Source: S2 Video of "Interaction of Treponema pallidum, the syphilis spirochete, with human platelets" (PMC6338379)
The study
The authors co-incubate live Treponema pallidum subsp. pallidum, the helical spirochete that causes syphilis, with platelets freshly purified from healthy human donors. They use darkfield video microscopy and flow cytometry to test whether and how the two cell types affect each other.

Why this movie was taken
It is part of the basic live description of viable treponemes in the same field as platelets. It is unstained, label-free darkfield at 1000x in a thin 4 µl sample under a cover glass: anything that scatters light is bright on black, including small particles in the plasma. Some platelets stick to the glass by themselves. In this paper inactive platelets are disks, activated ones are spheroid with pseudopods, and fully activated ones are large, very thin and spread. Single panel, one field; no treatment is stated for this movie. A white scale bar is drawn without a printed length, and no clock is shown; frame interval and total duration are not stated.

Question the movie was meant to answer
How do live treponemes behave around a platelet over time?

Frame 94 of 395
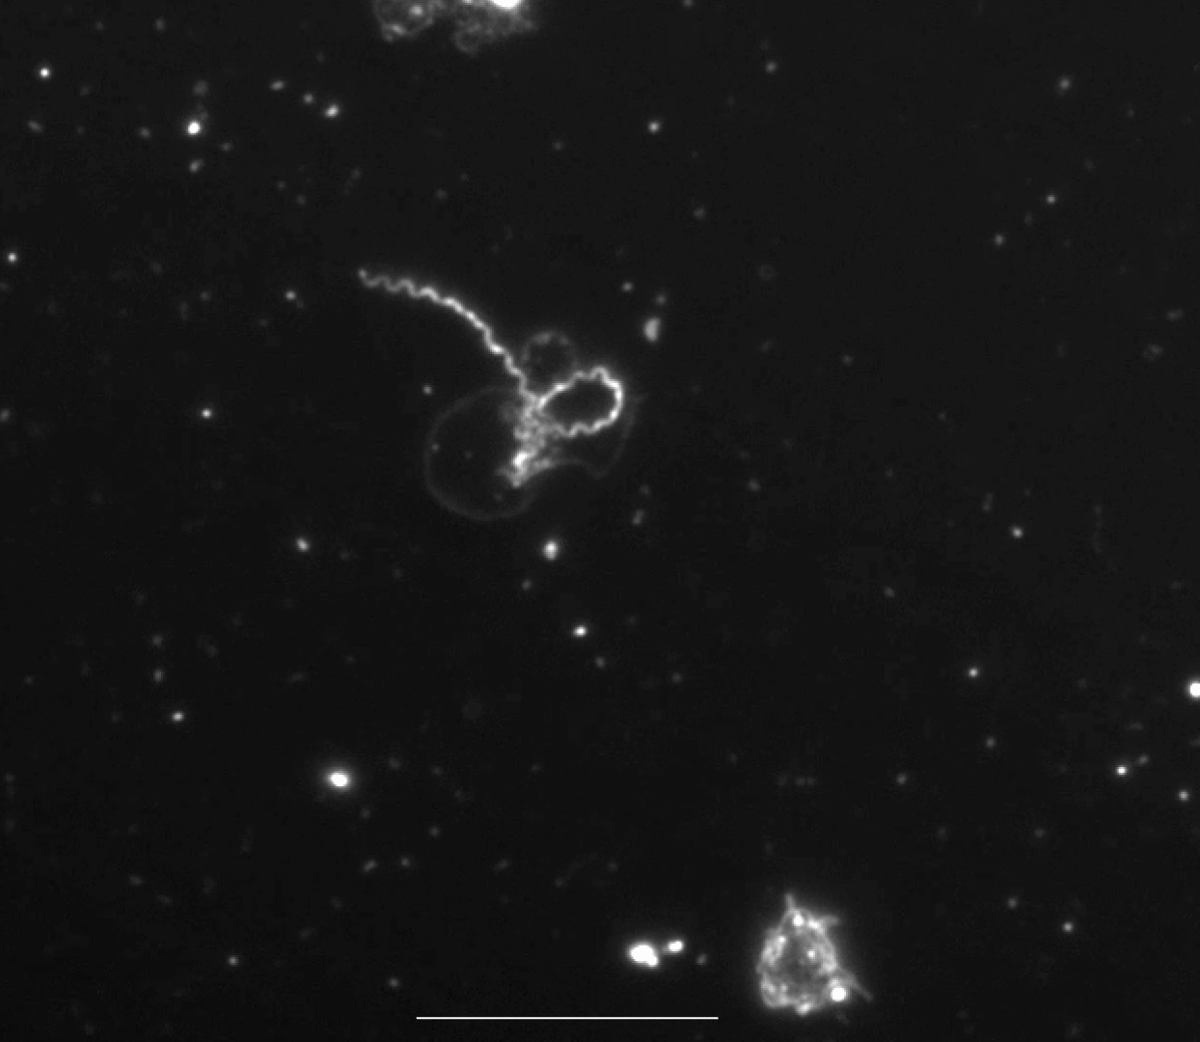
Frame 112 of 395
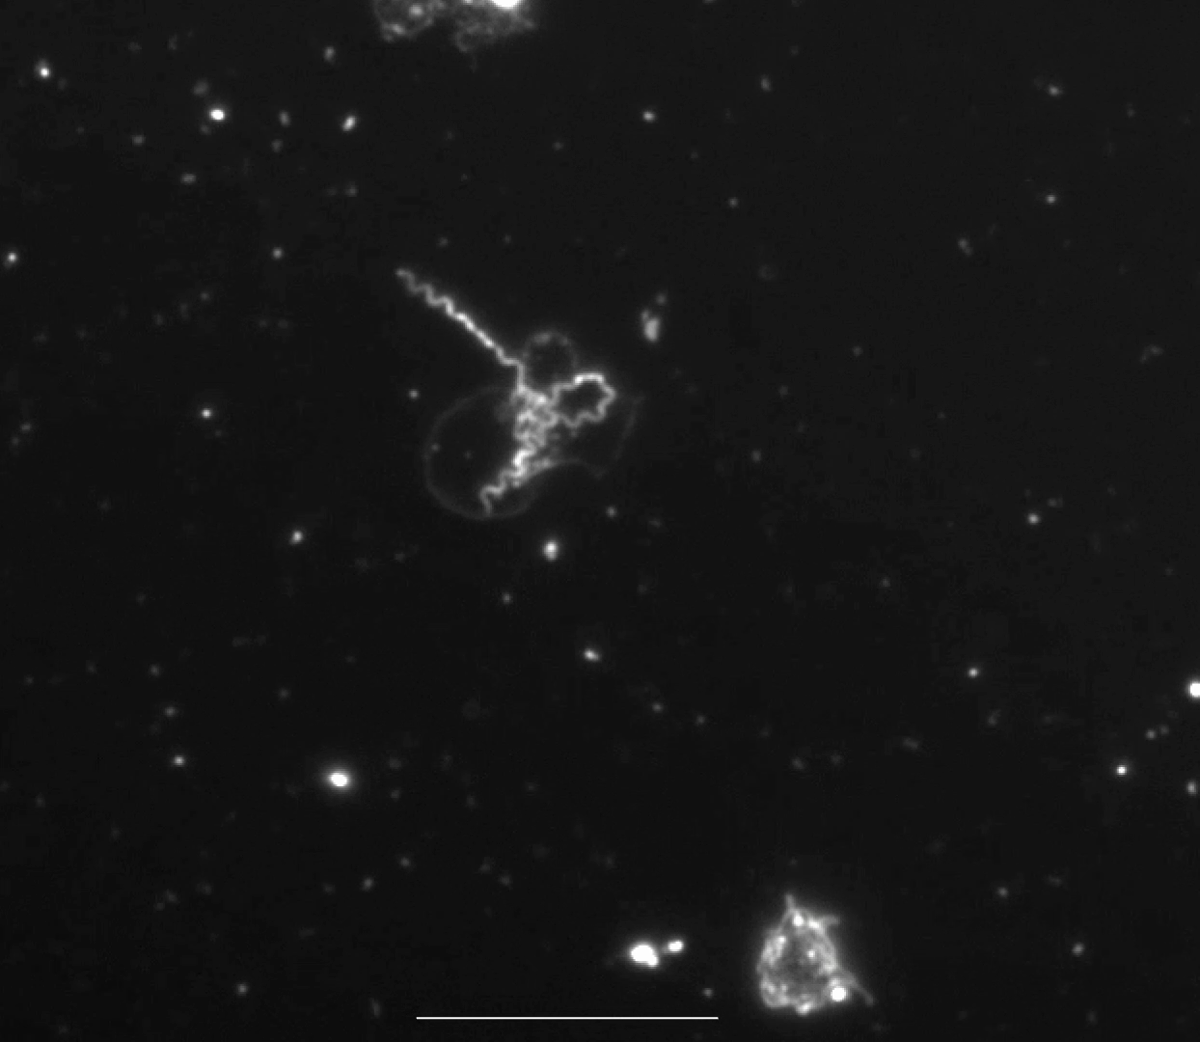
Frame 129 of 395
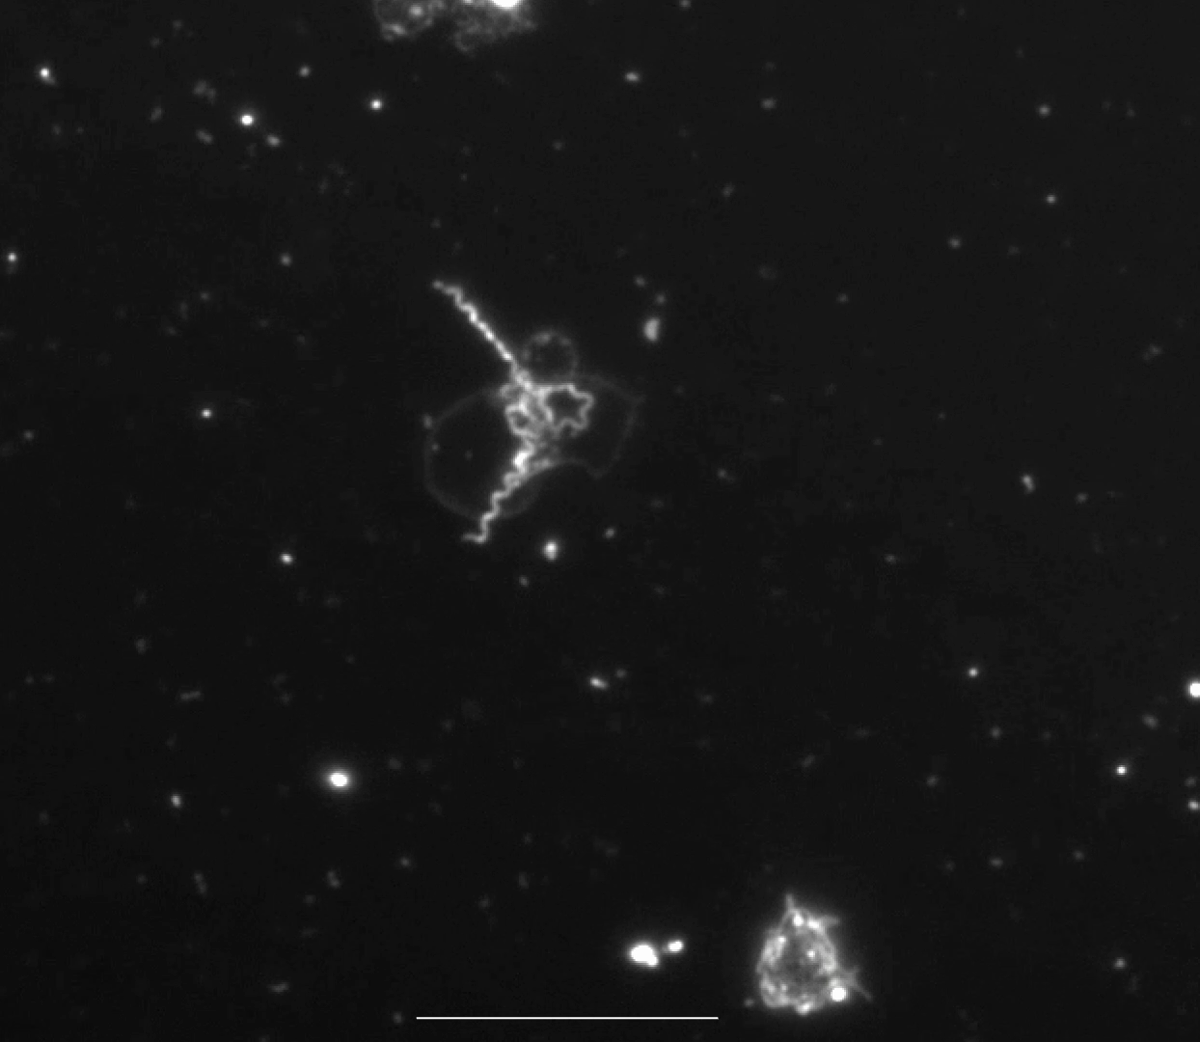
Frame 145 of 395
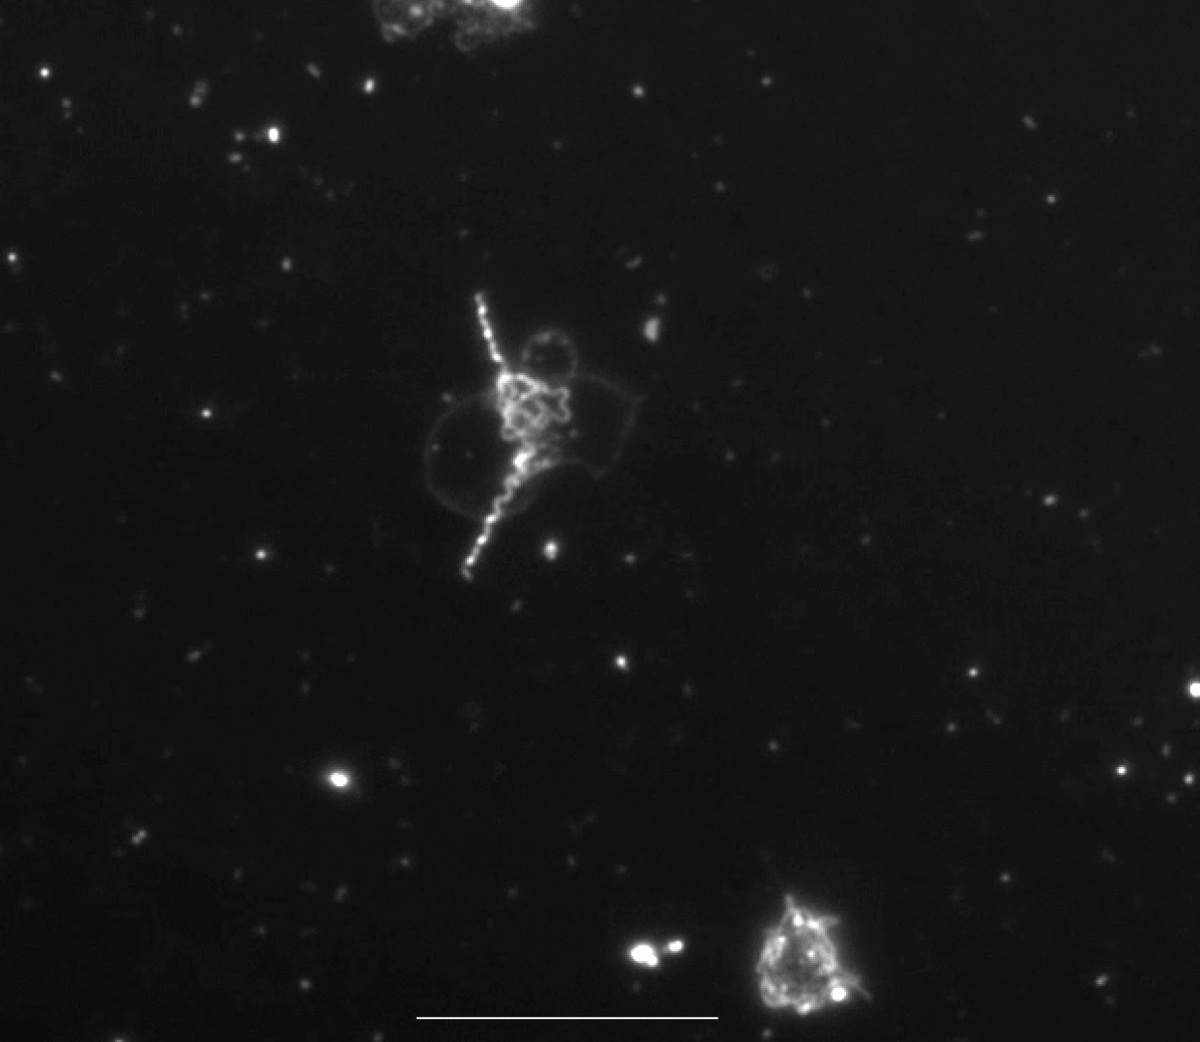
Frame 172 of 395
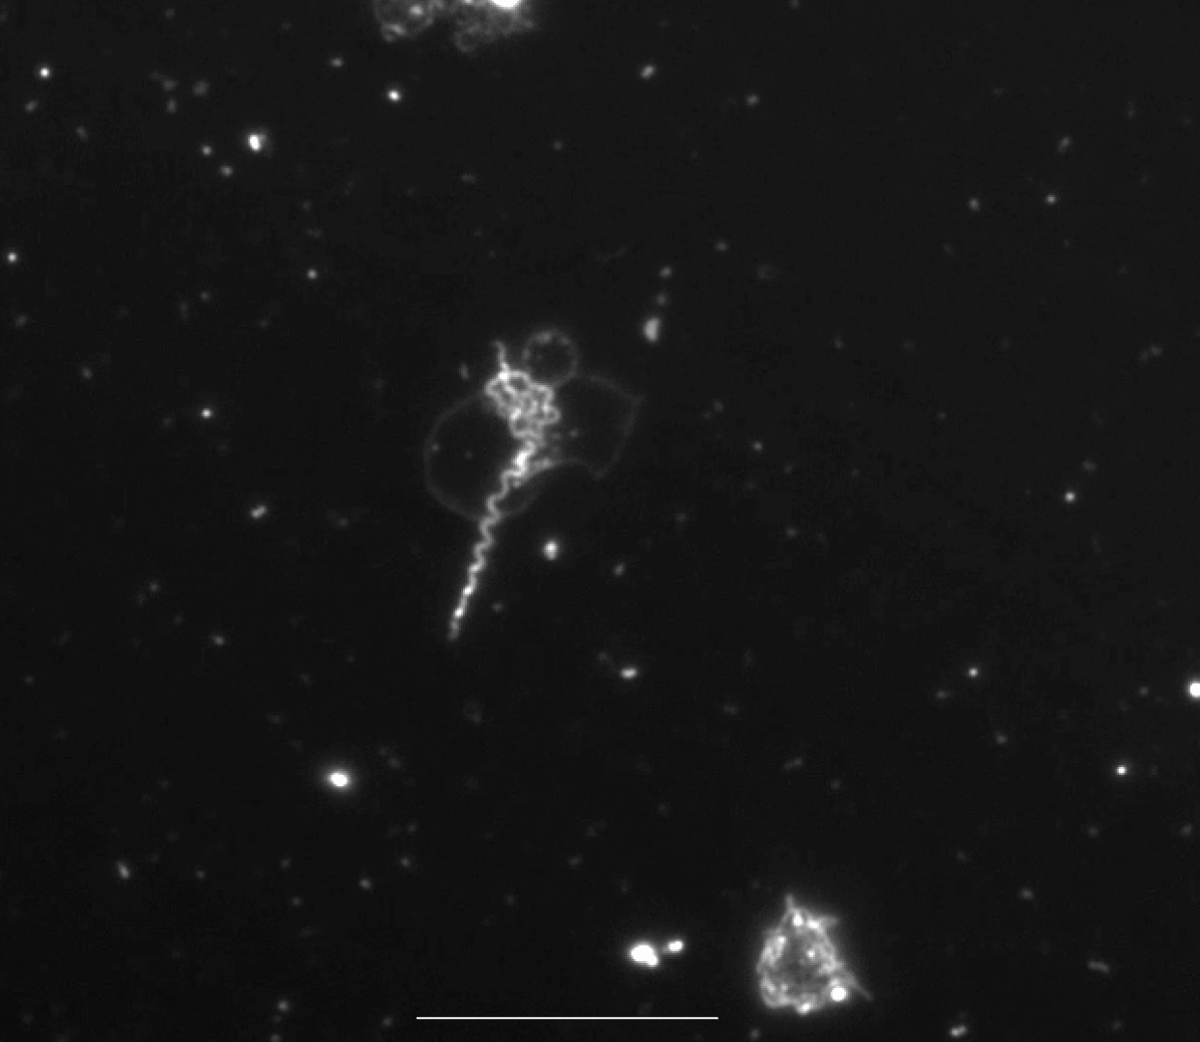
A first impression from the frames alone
One treponeme threads nearly its whole length through another treponeme's loops on a platelet, then leaves. Seen: the trailing arm shortens while a wavy end emerges on the other side. Arms plus gap keep one length within about 2% from frame 97 to 179, and the cell that leaves by frame 342 has nearly that length. Inference: a single body slid axially past a second, looped cell without being caught and without a single permanent attachment point. Adhesin-mediated contact is usually described as sticking, often by an end. A contact that holds sideways but lets the body slip lengthwise would fit both staying with a host cell and moving across it. One event, and the crossing itself is hidden by overlap.

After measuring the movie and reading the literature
Syphilis bacterium corkscrews past another on a platelet
In one filmed event on one platelet, a syphilis bacterium most likely screwed its whole length past a second, coiled bacterium, paused with its tail near the platelet centre and then left, which fits the crawling and back-and-forth movement already described for this species.

Limits first. The test that would settle this, two labels or 3D imaging of the crossing, cannot be run on a label-free 2D movie, and short-step coupling between the two arms was not significant (r=0.17, p=0.30). The count is one event on one platelet, plus one similar event judged mostly by eye in S4.

What is seen. A treponeme's free arm on one side of a spread platelet shortens while a wavy end grows out on the other side; one cell leaves and a coiled one stays. Over 39 unique frames (98-171) the upper arm loses 1.89 px per frame and the lower gains 2.00. Their sum stays at 278.5 +/- 3.7 px; with the 45 px hidden gap this equals the departing cell, mostly 322-328 px. From frame 232 to 291 the tail lingers at the granulomere, then comes free at 290-295. So, contrary to the first reader, there was a hold near one end.

What is inferred. One body, at 0.8. The upper arm was already a whole cell long before the crossing (309-332 px), the granulomere brightens about when the leading end should arrive, and a bright strand runs from the entry point into the knot. In the lower arm the helix nearly keeps its place while the tip advances about five pitches, as a screw would; upper-arm fits are poor. Against: both treponemes are about equally long, so a swap of identities conserves the same total, and the big loop does shrink as the lower arm grows. The new end appears while that loop is still full size, which argues for sliding but does not exclude the swap. Passing through the loops and any adhesin mechanism are untested.

Repeats. In S4, on another platelet, one arm vanishes beside a stationary neighbour as an end grows on the far side. S4 also shows this same pair sliding. S1, S3, S5 and S6 showed none in sampled frames.

Novelty. Small. The paper defines dynamic binding by coiling and back-and-forth translation and counts binding via another treponeme. S3 Fig shows this field before and after the crossing, the departure and the return. A 2026 paper describes T. pallidum crawling and single-pole attachment on epithelial cells, and slip-less crawling with mobile adhesins is described for Leptospira. What is left as new is one traced pass by a coiled neighbour, ending with a hold near the tail.

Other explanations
1. Identity swap (about 0.15): the arm cell is reeled into the knot and stays, while the loop cell unwinds into the lower arm and leaves. For: near-equal lengths make the totals identical; the loop outline shrinks at the right time (203 to 93-104 px over f98-145, -2.17 px/frame against +1.82 for the lower arm). Against: the new end appears by f94-98 while the loop is still full size and only the upper arm has shortened (315 to 227 px, f58-98), although the small loop could have fed it; lower arm + loop varies more (sd 8.0) than upper + lower (sd 3.2), but loop tracing is noisier; the strand at f174-181. Not excluded.
2. One long or dividing cell (about 0.02): two separate full-length bodies are seen in S3 Fig at 4 min 14-20 s.
3. Flow or drift (about 0.01): platelet and fixed spots appear still and motion follows the cell axis.
4. Swimming over or under the platelet without contact (a variant of the main reading, about 0.15 within it): the tail pause argues against it, but height is unknown.
5. Splice or duplicates: duplicates exist, but motion through unique frames is continuous.

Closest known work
PMC6338379 (source; opened): same cells and platelet; dynamic, indirect and reversible binding. Left as new: tracing one pass beside a coiled neighbour and the tail-end hold.
PMC13720188 (Commun Biol 2026; passages opened), nearest on the biology: T. pallidum crawls along epithelial cells, attached along its length, with reversals, besides single-polar attachment. It says such 'translocation via an undulating waveform' was already described with platelets; that wording was not returned when I searched the source paper, so I rely on it only as that paper's statement. Differs: epithelial cells, and no pass by another treponeme in the passages read.
PMC7419657 (Xu 2020; passages opened): Leptospira crawling is slip-less, by rotation plus adhesins free to move on the outer membrane (citing Charon 1981 and Tahara 2018, not opened). Nearly the contact rule proposed; different genus and host cell.
PMC7921401, PMC2542414 and PMC2408724: Borrelia adhesin and vascular work, seen as search results only, not opened.

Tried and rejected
- Total length as proof of identity: rejected, the second cell is about as long.
- Step-by-step coupling of the arms: not significant (r=0.17, p=0.30); f98-143 detrended r=0.26, p=0.22.
- Loop outline as a swap test: favours sliding only mildly, with a noisy trace.
- Upper-arm wave phase: poor fits, weak support only.
- Upper-arm tracking from f172 on: jumped to the small round object by the platelet; discarded.
- Contour of the remaining coiled cell: overlaps too dense, not traced.
- Search for bead and mobile-adhesin papers: nothing relevant.
- Two-label or 3D test: cannot be run on this movie.

